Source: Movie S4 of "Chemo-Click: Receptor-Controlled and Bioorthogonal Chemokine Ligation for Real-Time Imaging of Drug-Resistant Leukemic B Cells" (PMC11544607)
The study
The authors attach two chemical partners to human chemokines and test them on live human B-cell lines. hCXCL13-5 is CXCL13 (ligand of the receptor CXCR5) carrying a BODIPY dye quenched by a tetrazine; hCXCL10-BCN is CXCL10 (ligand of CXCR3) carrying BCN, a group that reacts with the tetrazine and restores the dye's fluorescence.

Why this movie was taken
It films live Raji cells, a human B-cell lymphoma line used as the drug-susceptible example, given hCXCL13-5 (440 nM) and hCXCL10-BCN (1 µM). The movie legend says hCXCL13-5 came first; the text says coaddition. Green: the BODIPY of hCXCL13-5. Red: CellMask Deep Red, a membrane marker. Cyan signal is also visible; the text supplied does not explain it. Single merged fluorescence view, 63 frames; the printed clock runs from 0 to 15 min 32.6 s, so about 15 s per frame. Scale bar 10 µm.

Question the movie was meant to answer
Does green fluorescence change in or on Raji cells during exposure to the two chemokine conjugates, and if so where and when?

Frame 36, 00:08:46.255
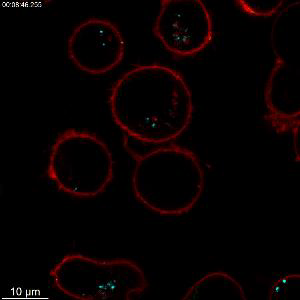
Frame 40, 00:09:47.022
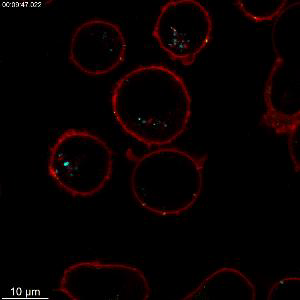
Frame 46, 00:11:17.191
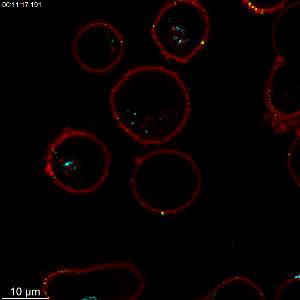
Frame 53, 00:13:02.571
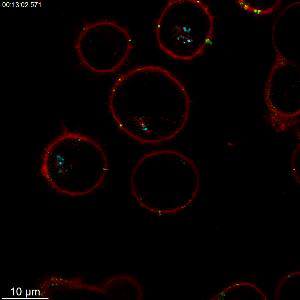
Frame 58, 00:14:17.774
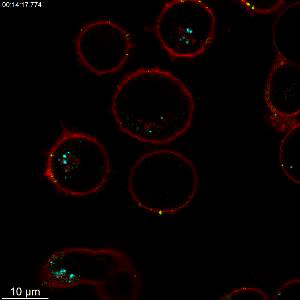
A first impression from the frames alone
BODIPY appears at the surface only after a long lag, then on several separate cells within about 1-2 min. Seen: no distinct rim BODIPY until pale spots at 8:46. Clear spots follow at 9:47-10:17 on cells that do not touch, and they are more numerous by 15:32. The printed clock shows no second interruption near the onset. Inference: if reagent was added in the 1:15-1:30 gap, simple binding followed by a steady bimolecular reaction should give a gradual rise. A lag followed by scattered bright points fits a threshold, such as receptor clustering, growth of chemokine aggregates, slow mixing, or a later uninterrupted addition of the second partner. The legend (CXCL13 first) and the text (coaddition) differ on exactly this point.

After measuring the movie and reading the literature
Late surface spots need no biological trigger
Green spots appear on the edges of nine of nine imaged lymphoma cells only some seven minutes or more after reagent was probably added, but the paper's own supplementary figure shows this, and slow arrival of reagent or a display cut-off hiding a weak steady rise could explain it, although neither cause was tested.

What could not be tested comes first: with no raw channels, addition log, tracer or single-conjugate movie, the cause of the delay remains open.

Raji B-lymphoma cells carry CXCR5 but little CXCR3, so the paired chemokines should hardly react on them. In Movie S4 they do react a little, late, as small spots on the cell edge. The first reader suspected a threshold process.

The delay is real in the displayed signal, in nine of nine rim regions of one movie. After two dark frames at 1:15-1:30, which probably mark addition, the rim BODIPY index stays flat and then climbs with a break at 8.05 min (7.0-8.95); a straight rise fits far worse. The clock shows no second interruption. But onsets span 2.5 min for eight regions and nearly 5 min for all nine, not 1-2 min, and the brightest regions cross first. Most spots brighten over three or more frames (22 of 28 overlapping traces); six rise within one or two. The signal also dips and recovers late on, so focus or movement matters.

In Movie S3, WSU-NHL cells under the same protocol show the same shape in five of five regions, with a lag of only 2-2.6 min. Small BCN on Raji (Movie S2) lags only 10-40 s.

The Methods give the order: cells loaded with hCXCL10-BCN, spun down, then 1 uL hCXCL13-5 dropped into 100 uL during recording, with no mixing described. The movie legend has it reversed, and a second addition at 8-9 min is unlikely. Two ordinary explanations fit. Reagent may arrive slowly: in S3 the medium brightens and dims just as rims light up, although its colour channel is lost and S4 lacks a clear counterpart. Or a weak steady rise is hidden by the clipped black level: S3 climbs 3-4 times faster and lags about 3 times less, as a fixed cut-off predicts, and WSU-NHL cells have more of both receptor transcripts. These movies cannot separate the two. Clustering, as for CCL21 and CCL5, could explain why the signal is punctate but is not needed for the delay.

The authors already print the observation: Fig S21 shows this field with no visible green at 0 and 5 min, a few rim spots at 10 and more at 15, without comment. What is left is finer timing and a caution: lag times here should not be read as reaction or receptor kinetics.

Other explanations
A. Threshold process on the cell: receptor clustering or chemokine/heparan sulfate co-assembly (about 12%). For: puncta from the start; 6 of 28 spot traces rise within 1-2 frames; puncta known for CCL21 and CCL5. Against: 22 of 28 traces rise more slowly; a punctate end state does not require a threshold in time. Untested.
B. Second, uninterrupted addition at 8-9 min (about 3%). Against: Methods give one addition during recording, hCXCL10-BCN loaded and spun out beforehand; Fig S21 labels the field 0/5/10/15 min; no interruption. For: no addition log.
C. Focus or cell movement bringing labelled membrane into view (about 5% as main cause). For: LysoTracker puncta return around frames 36-41; left-cell lumen shrinks; upper spot disappears and returns. Against: 9 of 9 regions gain rim signal; lower-central lumen is steady.
Arrival and display cut-off are treated together under best explanation.

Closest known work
Nearest: PMC11544607 (source, opened): Fig S21 shows the same field and the same late rim spots. Left as new: only the finer timing (15 s sampling, hinge near 8 min, per-region onsets) and the comparison of lag with S3.
PMC3904831 (opened, passages): CCL21 forms large surface puncta needing CCR7 and glycosaminoglycans. Same: punctate chemokine at the surface. Differs: other chemokine, endpoint images.
PMC11216747 (opened, passages): CCL5 forms heparan-sulfate-dependent puncta on CHO-K1. Same: puncta. Differs: other chemokine, no onset kinetics in passages read.
PMC5666081 (opened, passages): CXCL13 binds cell-surface heparan sulfate apart from CXCR5. No puncta imaging in passages read.
PMC10835923 (opened, passages): CXCL10 binds heparan sulfate, apparent KD about 7 nM. Not Raji.
PMC5620614 (opened, passages): review, chemokine oligomerisation on glycosaminoglycans.
PMC11077493 (abstract only): BODIPY-tetrazines lit by BCN.
No paper on a lag in two-chemokine ligation was found in the searches.

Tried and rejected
Straight rise from the dark frames: rejected for the displayed signal only (AIC -85.6 against -167.6). General step-like landing of bright aggregates: 22 of 28 traces slower, 6 of 28 compatible. Spatial front in S4: none. Plume in S4 medium: not found. Missing frames or second interruption: clock regular. Lumen-area focus test: usable throughout only in 2 cells, steady in one and falling in the other; segmentation failed in many frames on two more. Pre-onset slope is slightly positive, 0.027 +/- 0.010 per min, so a hidden rise is not excluded. Unbounded quadratic fit for S3 did not converge, redone with bounds. Green/blue ratio of lysosomal puncta rises (S4 about 1.03-1.07 to 1.1-1.24; S3 to 1.58); not pursued. Search for a mixing-delay reference found only flow-cell papers.

